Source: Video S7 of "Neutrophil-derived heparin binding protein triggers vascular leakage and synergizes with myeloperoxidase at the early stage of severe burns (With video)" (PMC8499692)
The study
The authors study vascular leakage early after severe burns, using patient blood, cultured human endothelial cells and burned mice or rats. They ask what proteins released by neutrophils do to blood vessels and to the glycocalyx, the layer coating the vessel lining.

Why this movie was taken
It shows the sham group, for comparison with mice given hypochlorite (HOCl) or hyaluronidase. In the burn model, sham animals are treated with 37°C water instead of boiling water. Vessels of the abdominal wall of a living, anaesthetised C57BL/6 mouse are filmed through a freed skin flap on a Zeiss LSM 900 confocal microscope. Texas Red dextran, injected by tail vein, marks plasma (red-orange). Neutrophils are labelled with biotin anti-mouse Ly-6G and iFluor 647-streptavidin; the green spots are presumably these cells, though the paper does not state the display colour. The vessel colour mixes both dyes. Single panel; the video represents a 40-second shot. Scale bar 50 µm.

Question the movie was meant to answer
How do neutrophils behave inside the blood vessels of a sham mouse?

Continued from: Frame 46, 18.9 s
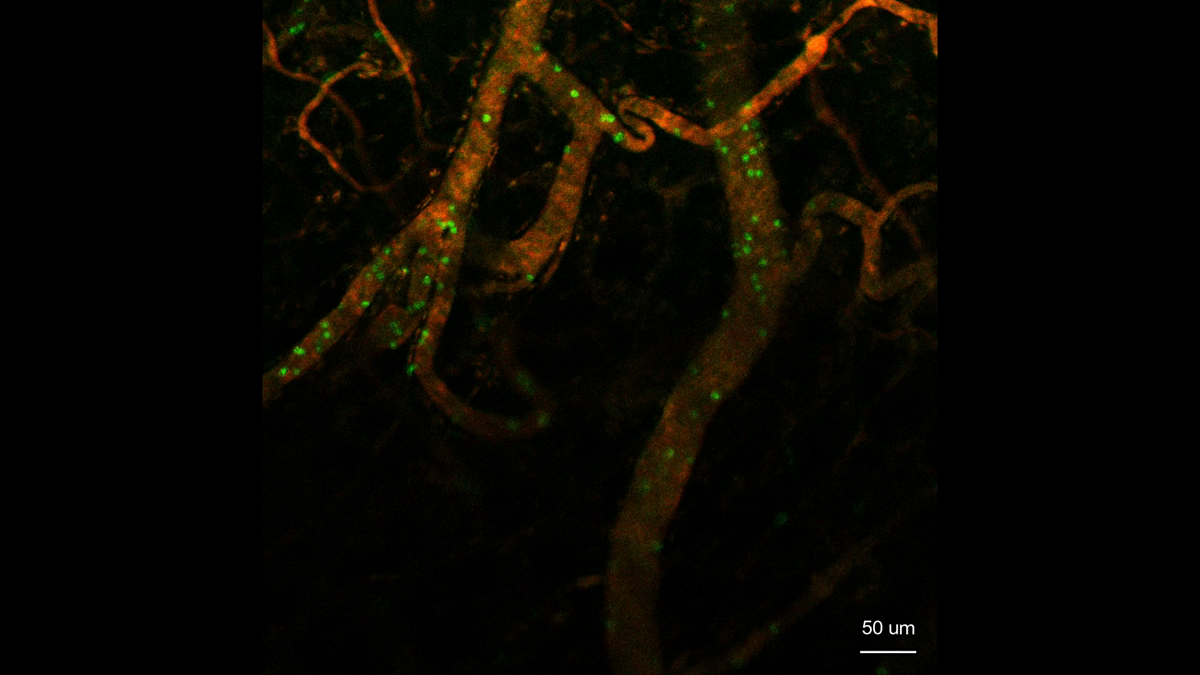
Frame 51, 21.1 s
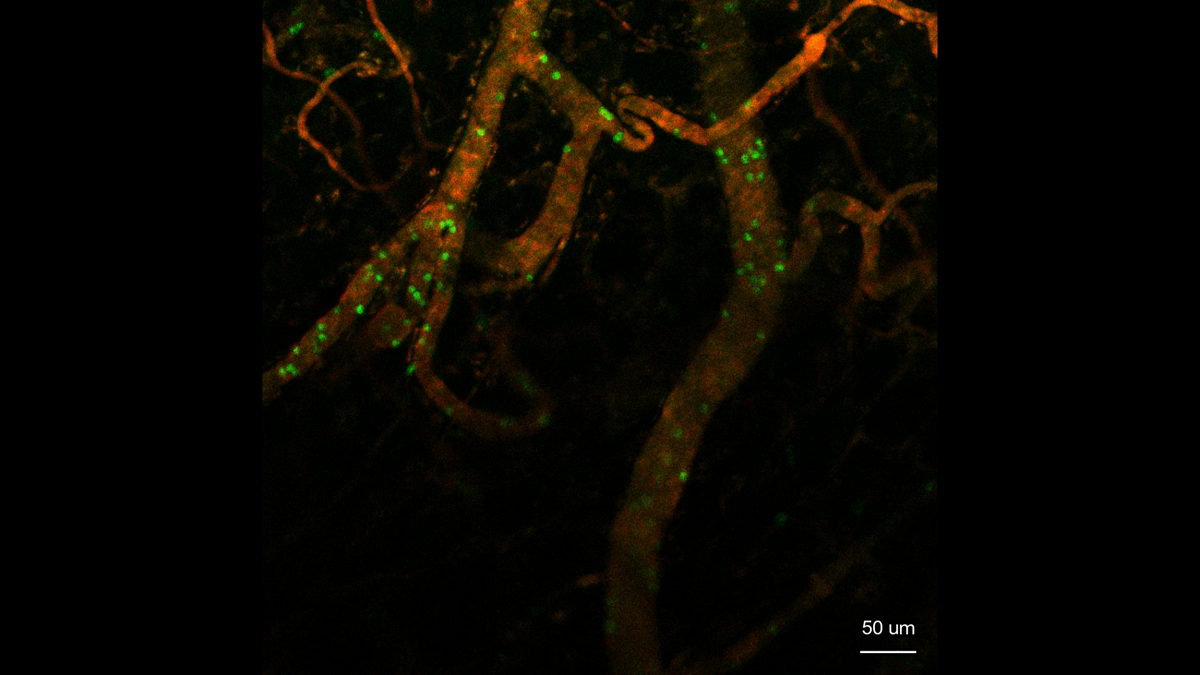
The junction is now shedding cells as well as receiving them, so its crowd looks like slow turnover rather than a one-way build-up. A Ly-6G-labelled cell at the edge of the cluster seems to slip about 10 µm into the outgoing limb, and another just ahead may have rounded in from the short limb below, qualifying my last note that nothing was clearing. Two bright cells still grip the notch, while a trunk neutrophil rolls about 14 µm toward it.

In the segment linking the curved branch to the trunk, the cell that left the corner runs on about 22 µm and the one ahead about 14 µm, while a cell at the fork seems to move about 12 µm up the trunk, away from the junction. At the tight loop's mouth, the front of the pair eases forward about 4 µm and stops, and the third cell holds, as do wall cells in the curved branch, so detachment remains cell by cell.

In the wide vessel, the newly gathered group barely advances, probably on more or longer-lived bonds, and two wall cells downstream hold. Farther on, matched cells move roughly 16-26 µm. Dextran stays confined, and no neutrophil visibly exits.

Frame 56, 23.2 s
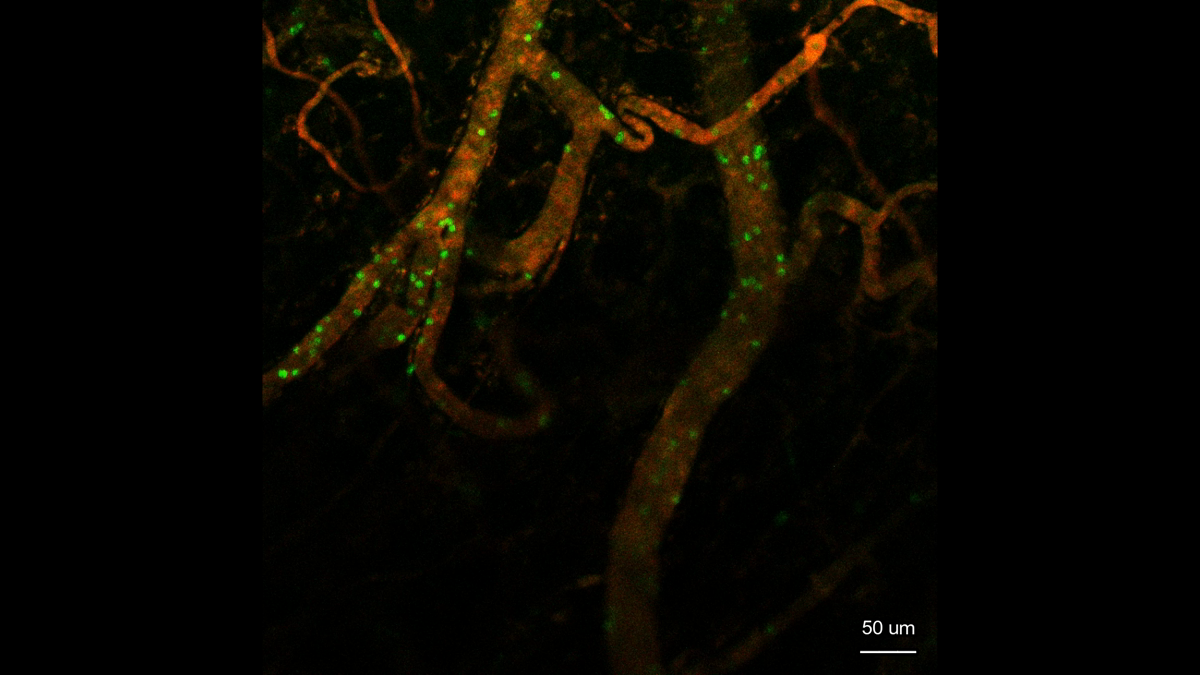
The sham neutrophils keep rolling or pausing cell by cell, and their routes need a second look. In the two limbs below the junction, several Ly-6G-labelled cells move about 6-11 µm toward it, while the notch pair still grips. In the wide vessel, the gathered group eases forward 10 µm or less, but cells farther downstream move roughly 10-25 µm, probably on fewer or shorter-lived bonds. Cells at the loop mouth and the curved branch's wall cell hold.

At the fork, a bright neutrophil has left its place and a similar one lies about 23 µm away, in the trunk on the side away from the junction. If they are the same cell, blood may drain both ways from the fork, not only to the junction; a trunk cell that slips 16 µm toward the junction supports that second outlet.

A neutrophil newly visible beside the trunk overlies a dim, deeper vessel segment, so it is probably intravascular. Dextran remains confined.

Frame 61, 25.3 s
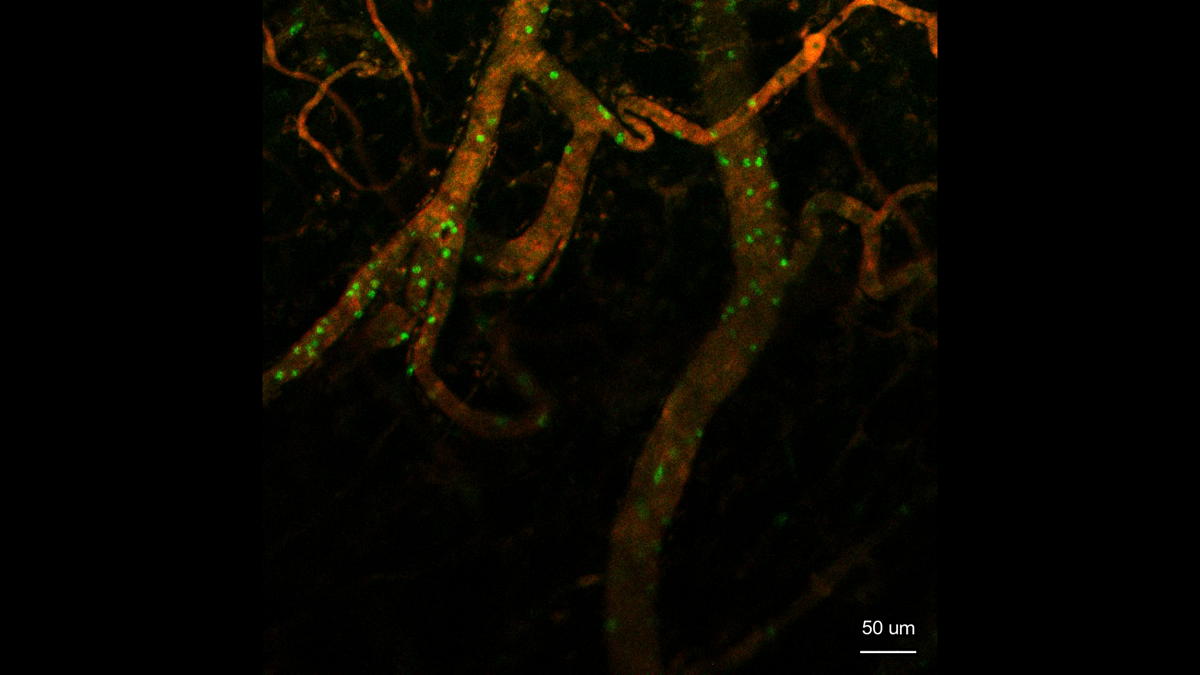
The sham neutrophils keep rolling, and those leaving the fork may be going both ways. Above it, two Ly-6G-labelled cells seem to move about 7 and 15 µm along the trunk away from the junction, while below it two others advance about 6-8 µm toward the junction. If paired correctly, the curved branch may feed both arms of an interconnected venular network, so my simple converging route was probably too neat.

Beyond the junction, several cells in the outgoing limb move roughly 9-18 µm, past one that holds. The notch group, the loop-mouth cells and the curved branch's wall cell stay put. In the wide vessel, the gathered group is loosening: some cells advance about 14-17 µm while one wall cell holds. Farther downstream, an elongated neutrophil aligned with flow is probably a faster cell stretched by scanning, or two overlapping.

The neutrophil over the deeper segment beside the trunk moves about 10 µm, too fast for usual crawling through tissue, supporting its intravascular position. Dextran remains confined.

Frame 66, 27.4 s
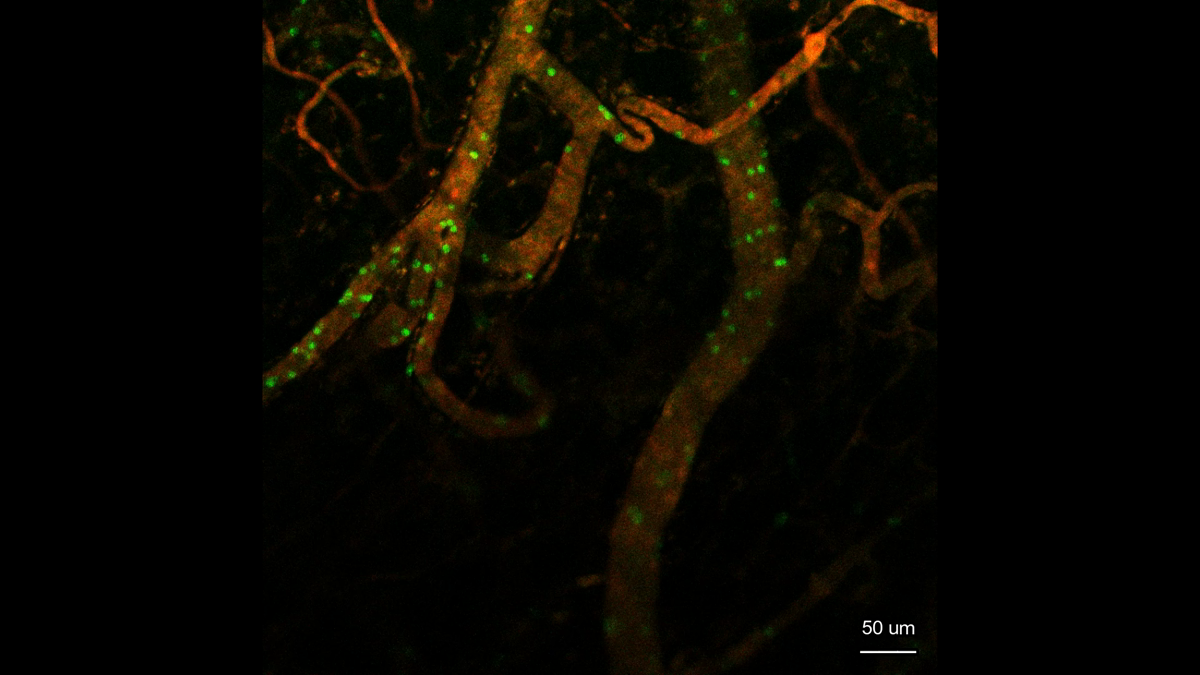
The neutrophils keep rolling in bursts, and small groups now form when followers catch up with slower cells. Beyond the junction, two Ly-6G-labelled cells in the outgoing limb close up into a touching pair as one moves about 8 µm and the other about 13 µm. A cell just ahead barely shifts, and most others cover 7-11 µm. Uneven bond lifetimes alone could create such clusters, without neutrophils actively binding each other.

Two trunk cells advance together by about 16 µm toward the junction, so flow along that stretch now looks secure. Above the fork, one cell holds, leaving an upward route unproven. The cell over the deeper segment slips about 6 µm toward the curved branch's wide part, probably its feeding end.

The notch, loop-mouth and curved-branch wall cells still hold. In the wide vessel, nearby cells range from no movement to about 20 µm; the elongated neutrophil may be the one now about 43 µm downstream, which would fit a faster cell. Dextran stays confined, and no neutrophil visibly exits.

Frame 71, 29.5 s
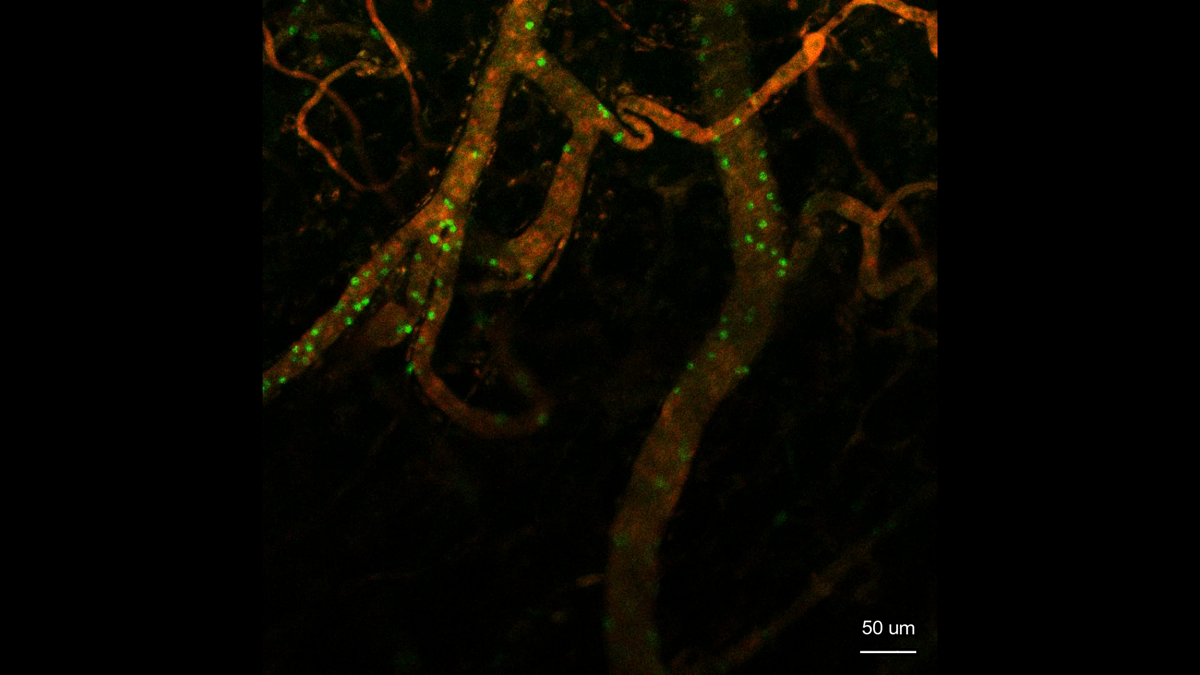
The sham neutrophils keep rolling, and the junction's notch is gaining cells from a side limb. In the short limb below it, one Ly-6G-labelled cell has probably moved about 25 µm and now sits beside the gripping pair, while its former neighbour advances only about 6 µm. This again fits convergence, with low shear at the merge probably favouring capture.

In the wide vessel, the row of three spreads out: one cell holds as the others move about 12 and 21 µm. The bright spot at the side-branch mouth now resolves as two cells, so contact there was probably crowding rather than firm cell-cell adhesion.

The cell over the deeper segment moves about 8 µm into the curved branch and sharpens, probably rising into focus, which supports that as the feeding end. Below the fork, another cell advances about 13 µm toward the trunk, while the loop-mouth and curved-branch wall cells hold. Dextran stays confined, and no neutrophil visibly exits.

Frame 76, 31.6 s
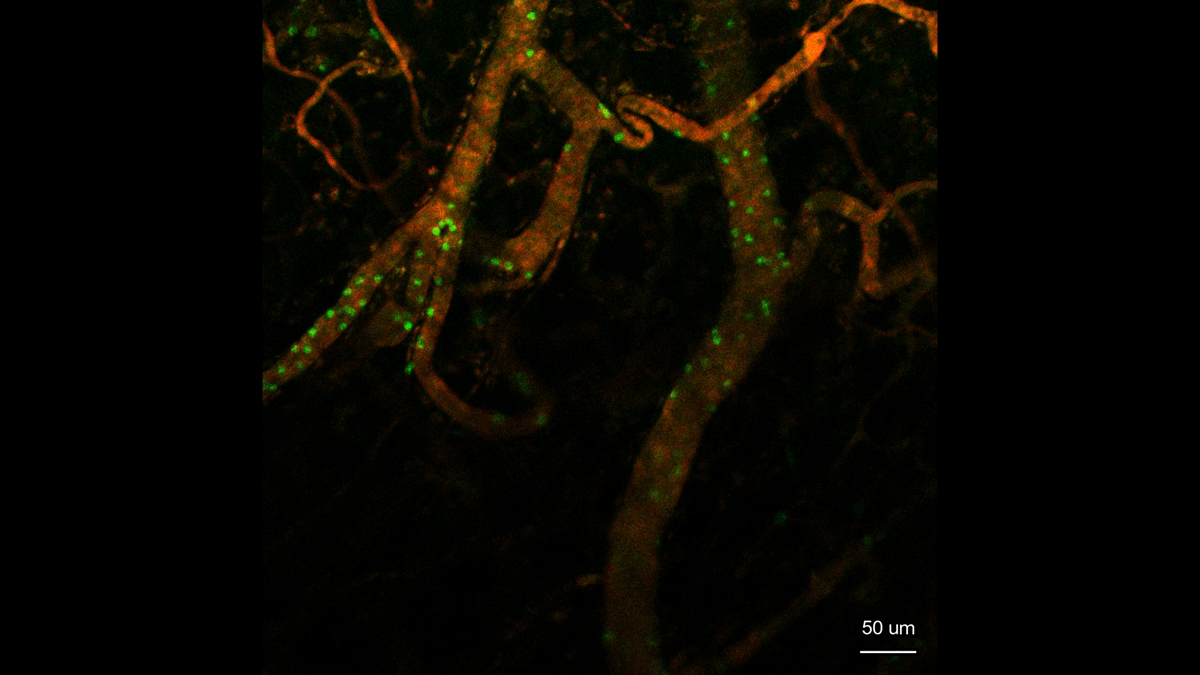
The network's split outflow now looks firmer: above the fork, one Ly-6G-labelled cell rolls about 9 µm along the trunk away from the junction, as another moves about 13 µm from the curved branch into the fork. This supports the upward route I called unproven. At the branch's wide end, a second neutrophil appears, about 13 µm from the first, consistent with feeding from a deeper vessel.

Around the junction's dark gap, the cells still grip, but one edges about 7 µm around its rim, so it is probably rolling slowly rather than firmly arrested. In the short limb below, another advances about 13 µm toward them; in the outgoing limb, most shift about 6-11 µm onward.

In the wide vessel, a cell near the wall covers about 19 µm while one across from it barely moves. Cells downstream of the side-branch mouth may have just released. The loop-mouth and curved-branch wall cells hold. Dextran stays confined, and no neutrophil visibly exits.

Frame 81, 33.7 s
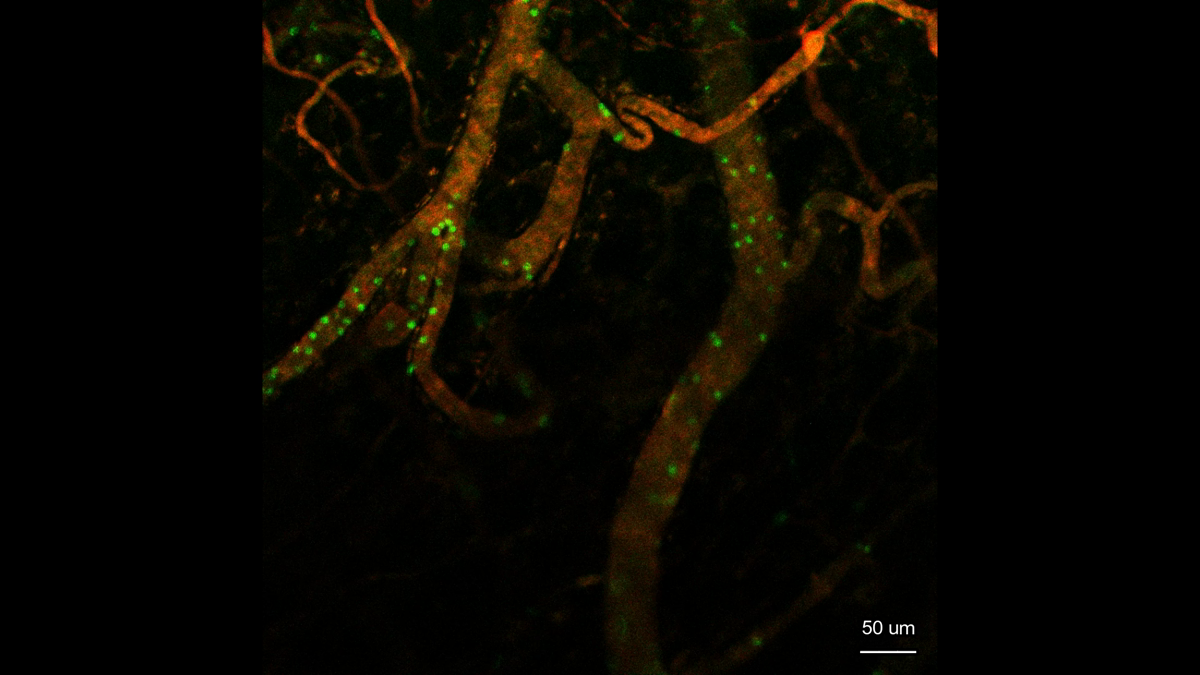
The sham neutrophils keep rolling past a junction cluster that has settled: all five Ly-6G-labelled cells around the dark gap stay within about 1-2 µm. The cell I called slowly rolling is therefore better described as pausing between slips. Low shear where the streams merge probably keeps these bonds loaded lightly, though integrin arrest would look the same this briefly. Capture there is not automatic: a cell from the short limb seems to round into the outgoing limb, about 12 µm, bypassing the cluster, while a trunk cell closes to about 11 µm behind one that holds.

In the curved branch, the two recently arrived cells advance about 10 and 17 µm, supporting deeper feeding, as the cell at its lower edge, the older wall cell and the loop-mouth cells hold. Outgoing cells cover 3-12 µm; in the wide vessel, one probably moves 27 µm past another that barely shifts.

In the thin, dim vessel near the tissue edge, two neutrophils advance in single file by roughly 10-15 µm, and a third, which has been creeping along the same line at about 1 µm/s, brightens, probably coming into focus. All three follow one lumen, so they are probably intravascular. Dextran stays confined, and no neutrophil visibly exits.

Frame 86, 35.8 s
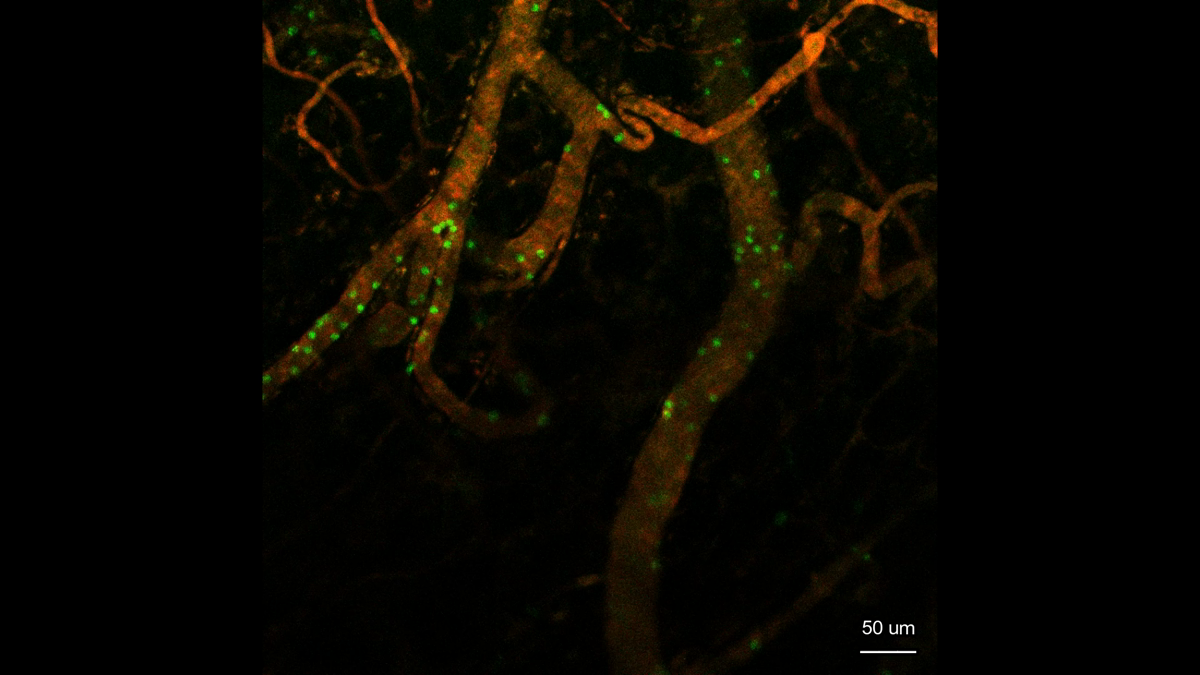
The sham neutrophils remain a rolling population with a few stable holding sites. All five Ly-6G-labelled cells around the junction's dark gap still hold within about 2 µm. Their ringlike arrangement suggests that the gap may be a tissue post between merging limbs, offering endothelium and slow flow on several sides. Passing cells are not all caught: one in the outgoing limb rolls about 18 µm, while most of those ahead shift 5 µm or less.

In the curved branch, two cells advance about 14-16 µm past the held lower-edge cell, and another sharpens in the dim segment behind them, further supporting deeper feeding. The older wall cell and loop-mouth cells still hold.

In the wide vessel, a loose group appears upstream, so delivery continues. The cells above the side-branch mouth probably move about 10-20 µm and regroup; farther along, one wall cell covers about 19 µm while another barely moves, though some faster cells cannot be paired. Dextran stays confined, and no neutrophil visibly exits.

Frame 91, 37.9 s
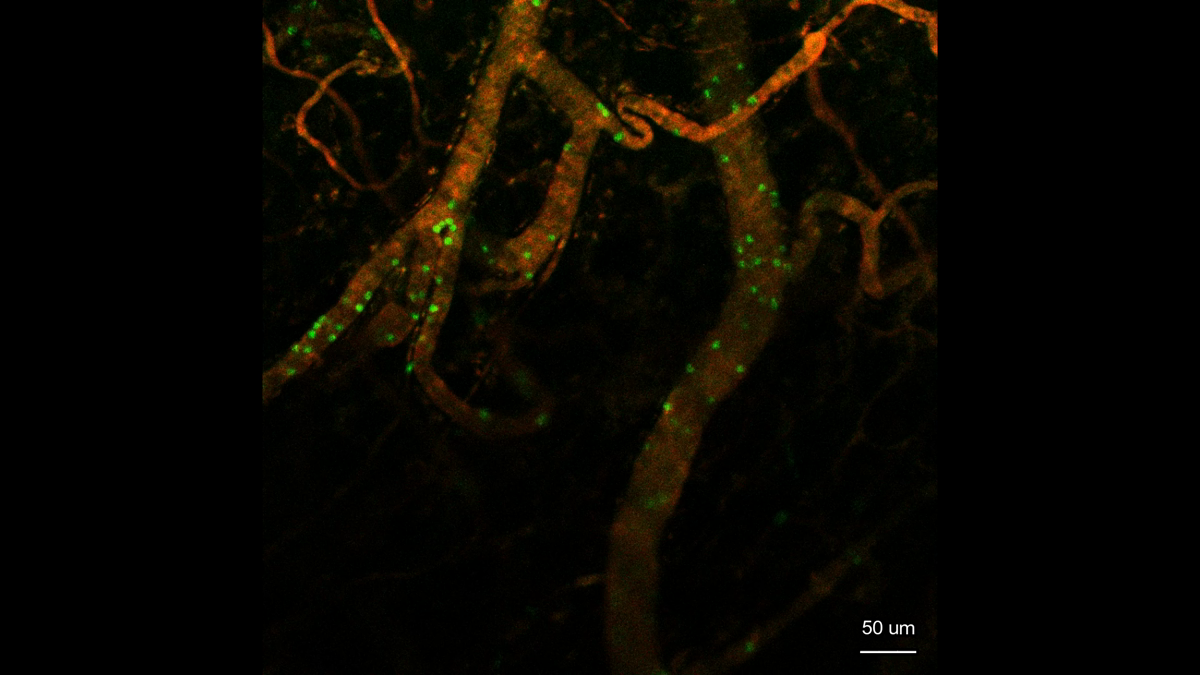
The sham neutrophils are still rolling between a few stable holding sites. In the curved branch, three Ly-6G-labelled cells advance about 6, 14 and 18 µm, the middle value in the dim feeding segment, while the lower-edge and older wall cells hold, so local bonds rather than stopped flow set who moves. A cell high in the trunk slips about 5 µm farther from the junction, supporting the upward outflow.

The junction cluster and loop-mouth cells stay attached. In the wide vessel, the upstream group probably moves 16-24 µm past one wall cell that holds, while one of two paired wall cells farther down may have released. Two cells in the thin tissue-edge vessel shift about 6-9 µm in the same direction along it, strengthening the intravascular reading.

Across the movie, dextran stays confined and no neutrophil visibly exits. Sham cells thus roll and pause without visible leak, though roughly 38 s is too brief to exclude transmigration, and flap preparation may have promoted the rolling.

